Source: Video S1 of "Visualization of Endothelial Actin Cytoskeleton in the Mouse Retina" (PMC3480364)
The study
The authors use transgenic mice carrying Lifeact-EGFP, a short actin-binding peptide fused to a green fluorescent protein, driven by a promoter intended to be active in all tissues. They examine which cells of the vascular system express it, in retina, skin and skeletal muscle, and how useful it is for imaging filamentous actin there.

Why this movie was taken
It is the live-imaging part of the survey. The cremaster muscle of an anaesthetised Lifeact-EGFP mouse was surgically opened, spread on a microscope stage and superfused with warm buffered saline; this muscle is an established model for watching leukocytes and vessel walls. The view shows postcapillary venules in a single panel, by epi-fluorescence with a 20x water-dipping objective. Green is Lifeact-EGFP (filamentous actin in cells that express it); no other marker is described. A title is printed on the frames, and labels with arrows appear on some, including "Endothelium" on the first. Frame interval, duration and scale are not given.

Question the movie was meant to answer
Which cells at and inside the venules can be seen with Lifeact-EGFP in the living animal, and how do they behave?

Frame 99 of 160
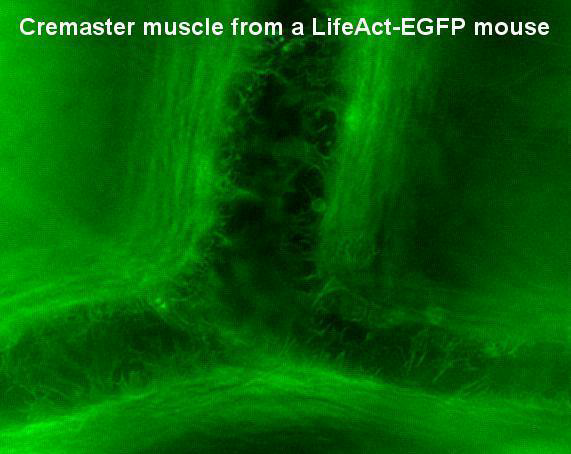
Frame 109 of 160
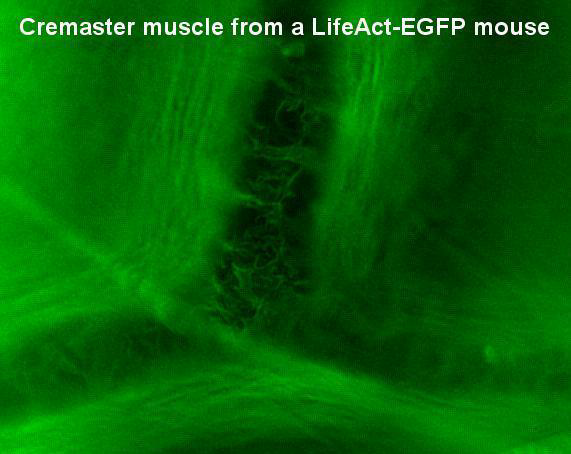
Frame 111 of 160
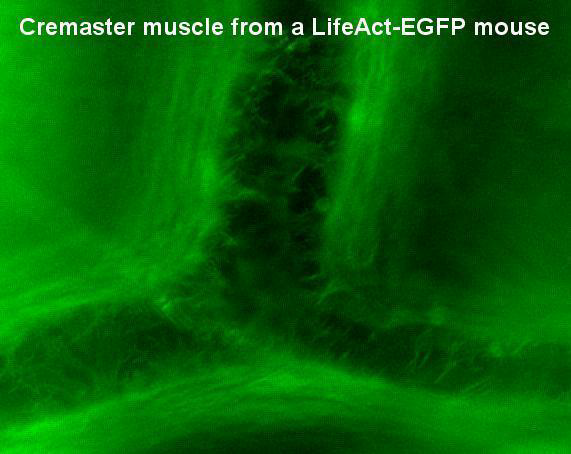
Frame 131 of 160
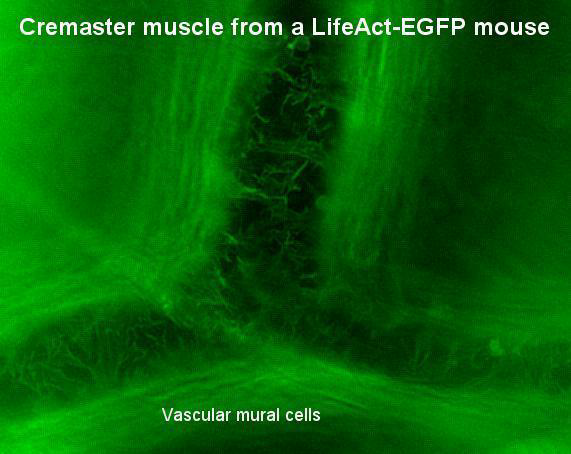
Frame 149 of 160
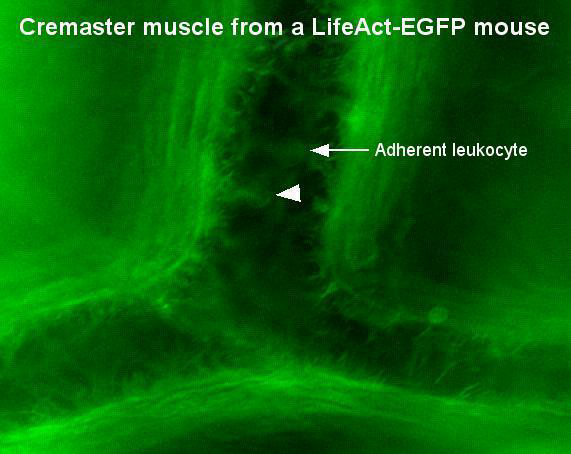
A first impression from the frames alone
Lengthwise actin bundles stay beside the vessel and do not cross its face, so they may not be endothelial stress fibres. Seen: in the crown planes (109, 123-146) the face of the tube shows only short forked mural processes and dark gaps. Long parallel bundles remain fairly distinct in broad bands on both flanks. Endothelium should also line the crown, so axial stress fibres or junctional actin might be expected through the gaps, but none are resolved. Inference: the bundles could belong to perivascular fibroblasts, adventitial cells or adjacent muscle. Alternatively, en face endothelial actin is simply too thin and dim for epi-fluorescence. This questions the stress-fibre reading in my notes and the assumption that endothelium is visible from every angle.

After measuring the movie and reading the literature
Lengthwise actin strands lie outside this small vein
In one living mouse muscle, the long glowing strands beside a small branching vein appear to lie outside its wall and mostly run alongside it, so they are probably not fibres inside the vein's lining cells; which cells or tissue they belong to cannot be told from this one-colour movie.

What cannot be tested comes first: the movie has one colour, no calibrated depth, no scale and no second preparation. It shows one branch point in one animal, so it cannot say which cells hold the strands.

The first reader's observation is correct. With focus on the top of the upright venule, long strands run beside it but none as strong crosses it. In 24 registered frames (123-146) line strength along the axis is 3.94 (left flank), 2.44 (right) and 1.37 (crown), where 1 means no preference. The crown carries short forked or hoop-like processes with dark gaps. Adding the flank pattern to the crown raises the score to 2.60 at full strength and 1.89 at half, but only 1.61 at a quarter. Strong crown strands are thus absent; faint ones could be missed.

Where do the strands lie? On both flanks of the upright vessel the lumen edge moves inward by about 30 pixels as focus rises, while the outer lines hold their place. This favours a position outside the wall. Lines at 198 and 384 coincide with the deepest wall seen, so only the farther ones are clearly outside, and the widest plane of the vessel may not have been filmed. Along the whole vessel system, line direction lies within 10 degrees of the nearest wall in 7 of 7 flank segments (frames 25-26), 6 of 7 (99-104) and 5 of 7 (109). Against this, left-flank lines show no axial preference in the deepest planes, and an oblique band crosses the lower vessel in frame 109.

The suspicion that these are not endothelial stress fibres is therefore favoured, at about 80% for the outer lines. Perivascular connective-tissue cells are the leading carrier (45%). Muscle strands are a real rival (25%): Fig. 4B shows curved muscle strands near a cremaster vessel and no lengthwise sheath.

The second worry, that endothelium should have been visible on the crown, is largely answered in the paper: in skin and cremaster Lifeact-EGFP is strong in mural cells 'but weakly in ECs'. Endothelial axial lines do appear in the retina and over a CD31-positive ear vessel, so the limitation is likely to be this tissue's expression plus NA 0.5 epi-fluorescence (inference).

The paper does not mention the strands. A sheath of perivascular fibroblasts on larger venules is known in brain, and gapped pericytes on cremaster venules are known. What remains new is a modest sighting with an unknown carrier; confocal sections with endothelial, mural, fibroblast and muscle markers would decide it.

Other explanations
1. Skeletal muscle strands deflected alongside the vessel. For: bright muscle label; Fig. 4B shows thin muscle strands that curve near a cremaster vessel; 2/7 segments off the wall direction in frame 109. Against: lines follow the wall on three arms in most planes; no striation seen, though resolution may not allow it. About 25%. The oblique junction band may be such a strand, a nerve or another vessel.
2. Endothelial stress fibres or junctional actin on the vessel shoulders. For: Fig. 4C shows lengthwise Lifeact lines over a CD31-positive ear vessel; the widest vessel plane may not be in the movie; lines at 198 and 384 lie at the frame-1 wall. Against: outer lines do not move with the lumen edge; ECs weak here. About 15%.
3. Lengthwise mural cells. For: mural cells are bright. Against: processes on the crown are short, forked or hoop-like; outer lines lie outside the wall. About 10%.
4. Autofluorescent collagen: no control. About 5%.
5. Endothelial actin present on the crown but too dim: not a rival to the outer position; cannot be excluded (25% injection missed) and probably true.

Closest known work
PMC3480364 (source, opened): same movie; already reports weak endothelial and strong mural Lifeact in cremaster. Flank strands not mentioned.
PMC10704358 (opened, passages): nearest for the proposed carrier. Perivascular fibroblasts form a sheath outside mural cells on arterioles and on venules of 12 micrometres or more. Same position; differs in being brain, and the passages describe flattened lamellar sheaths, not lengthwise actin bundles.
PMC3448630 (opened, passages): cremaster venules have an alpha-SMA pericyte sheath with gaps (mean 9.7 square micrometres untreated). Same as the forked processes and gaps on the crown; fixed tissue; no lengthwise bundles in the passages read.
PMC11196655 (opened, search words not found): cremaster neutrophil diapedesis.
PMC6581778 (abstract only): intravital LifeAct-GFP of lymphocytes at high endothelial venules.
Left as new: only the sight of lengthwise Lifeact-positive strands outside a living cremaster venule, carrier unknown. Ten title-and-abstract searches found no description; that is a limited search.

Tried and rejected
Profile correlation between thirds of the vessel: weak and inconsistent, replaced by the tilt scan. Automatic 'strongest line' wall tracking jumped to edges and labels; replaced by half-height lumen edges and peak positions. Phase correlation between focal planes gave shifts up to 25 px, driven by structure. Crown scores in defocused planes (1-8, 91) not counted as absence. 'No bundle crosses the vessel' rejected in its strict form: oblique band in frame 109. My earlier statement that muscle is unlikely because its fibres run straight was dropped: Fig. 4B shows curved muscle strands. 'Follows every wall in every plane' narrowed to 7/7, 6/7 and 5/7 segments. 'Outside by up to 50 px on the left' not extended to all flanks, since position was tested only on the upright vessel.

